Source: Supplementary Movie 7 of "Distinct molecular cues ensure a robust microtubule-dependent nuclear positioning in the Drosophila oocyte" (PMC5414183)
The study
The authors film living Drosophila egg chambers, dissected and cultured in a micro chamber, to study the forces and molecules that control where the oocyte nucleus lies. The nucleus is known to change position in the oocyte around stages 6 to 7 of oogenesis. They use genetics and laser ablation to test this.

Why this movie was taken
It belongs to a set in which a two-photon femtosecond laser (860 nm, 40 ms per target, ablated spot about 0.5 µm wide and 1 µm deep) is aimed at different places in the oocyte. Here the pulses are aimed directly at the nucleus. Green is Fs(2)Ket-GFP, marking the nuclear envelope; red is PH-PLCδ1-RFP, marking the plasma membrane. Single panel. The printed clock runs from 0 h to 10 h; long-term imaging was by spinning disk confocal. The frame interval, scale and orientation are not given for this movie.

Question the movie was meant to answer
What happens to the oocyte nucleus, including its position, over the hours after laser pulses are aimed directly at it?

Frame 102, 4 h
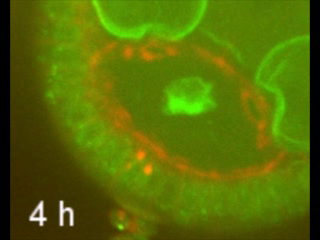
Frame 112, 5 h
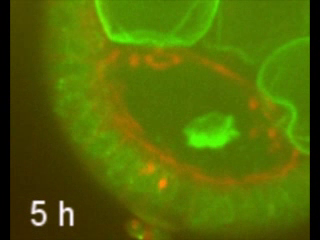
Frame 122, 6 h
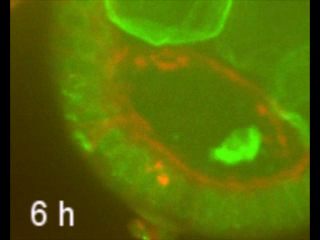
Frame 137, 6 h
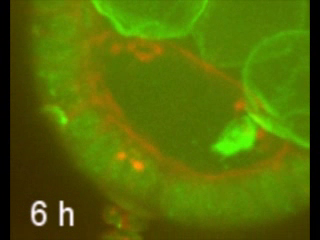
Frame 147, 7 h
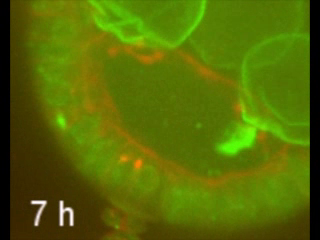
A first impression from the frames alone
The bright, thick Ket-GFP side faces forward while the thin-rimmed dome trails. Seen: before travel the bright band faces the posterior or follicle side. As the nucleus moves it becomes a cup covering the follicle-facing and leading sides, and the dim dome faces the cytoplasm left behind. Established: in normal migration, microtubules push from behind and can indent the rear. Inference: if the bright zone is folded or loaded envelope, it is not at the rear where pushing is expected. The nucleus may have turned, may be compressed against resistance ahead, may be pulled from the front, or the band may be dense nuclear contents carried passively. This tempers the earlier suggestion that the band marks the pushed side.

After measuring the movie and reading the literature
Bright side of nucleus faces back, then sideways-forward
In one laser-hit fly egg cell, the bright side of the nucleus mostly faced the rear of the cell until the nucleus was moving sideways, and then shifted partly toward the front in half of the steps that could be measured.

The main test came out mixed. In the window named, the bright side of the oocyte nucleus faced within 60 degrees of travel in 2 of 4 measurable steps; over the whole journey it did so in 4 of 7, with two steps sideways and one rearward. This is one nucleus, with five distinct images in frames 112-136.

A bright side, a dim thin-rimmed dome and a late cup are clearly visible. Through frame 112 the bright side lay within 30 degrees of the estimated posterior in 20 of 23 distinct images, and afterwards in 1 of 4. The exceptions include the first two images, where the nucleus is nearly saturated. Meanwhile the nucleus moved sideways, at a net angle roughly perpendicular to posterior. So at frames 108-112 the band lay on the flank, 72-73 degrees from travel. From frame 118 it spread onto the forward side. The leading half was at most 1.32 times brighter than the trailing half. A sector on the trailing side brightened too, so the late change is partly a general filling-in of a shrinking, irregular nucleus.

The starting geometry resembles a familiar one. Unablated Movie 1 and Figure 1d show a bright, indented posterior envelope with sideways travel, and the paper reports no link between indentation and travel direction, with angles above 90 degrees in 52% of time points. But Movie 1 differs later: its bright side was toward the rear in 6 of 6 steps. Movie 11 was forward in 3 of 10, all before travel; Movie 12 in 3 of 7, weakly. A forward-facing spell is therefore neither universal nor confined to the ablated nucleus.

The first reader is right that the band was mostly not at the rear, and that this tempers its use as a mark of the pushed side. It is not evidence against posterior pushing: the paper puts microtubules and Mud on the posterior side, which here was the flank. No microtubule marker was filmed, so that remains inference.

I favour a posterior fold or thickening in a damaged nucleus that later folds or turns, at about even odds. Passive bright contents, a slow turn (the band drifted from 197 to 72 degrees over the record), compression ahead and a front pull are all untested. A 3D stack, chromatin and microtubule markers, and more targeted nuclei are needed. The paper gives Movie 7 one sentence and a caption, and it is in none of the figures I opened. What is left as new is small: the orientation and cup of one damaged nucleus.

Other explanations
(1) Laser-damaged nucleus with Ket-GFP-rich contents or collapsed envelope carried passively, with no relation to travel (about 25%). For: filled and irregular from frame 1, area 1691->1458 px; Movie 8 also ends bright-filled and compact. Against: posterior orientation in 20 of 23 images. Can coexist with the best explanation.
(2) Slow turn of the nucleus in 3D, or focus change (about 12%). For: bright angle runs 197->115->72 deg. Against: the 150 deg sector did not dim as 0 deg brightened, but one plane or projection cannot exclude it.
(3) Compression ahead by cytoplasm or cortex (about 8%, late cup only). For: gap to the red outline falls 26->13 px as forward signal rises; Movie 1 gains a second dent on the leading/anterior side near the corner. Against: extension begins with a 21 px gap, and the trailing -150 deg sector also brightens.
(4) Pull from the front (about 5%). For: nothing measured beyond forward brightness in 4 of 7 steps. No recoil, motor or microtubule marker. Paper: anterior cuts left most migrations successful, in other oocytes.

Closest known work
Nearest: PMC5414183 (source, opened). Same marker and organ; posterior thick indented envelope with sideways travel in Movie 1/Fig. 1d, and no indentation-travel correlation. What is left as new: only the brightness orientation of the one nucleus-targeted case, its posterior-to-forward change after frame 112, and its cup shape.
PMC10814754 (review, opened in passages): nuclear posterior hemisphere enriched in MT nucleation, Mud, Asp, calmodulin, dynein; nucleus mainly pushed. No bright leading Ket-GFP side or nucleus ablation in the passages read.
PMC10337908 (C. elegans oocyte nuclear collapse, search abstract only): cytoskeletal force collapsing weakened nuclei; genetic, different organism.
Zhao et al. 2012 and Loh et al. 2023 are seen only as citations; not found in the searches, so their images were not checked.

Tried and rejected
My first version said 0 of 3 unablated movies had a forward-facing bright side, from displacement not corrected for drift. Corrected, Movie 12 has 3 of 7 forward steps, so that statement is withdrawn. It also omitted early frames (bright at 197 and 171 deg at frames 1 and 8), which weaken a fixed posterior orientation, and did not count the trailing-sector brightening.
First track of Movie 11 locked on a nurse nucleus, redone. A check lost the nucleus at frame 133; a check replaces it. Masks after 137 merge with nurse envelope and are unused. Raw displacement rejected: chamber moves up to about 20 px between images. Control circle fit is imprecise on indented nuclei and Movie 12 is affected by nearby green aggregates, so control counts are rough.

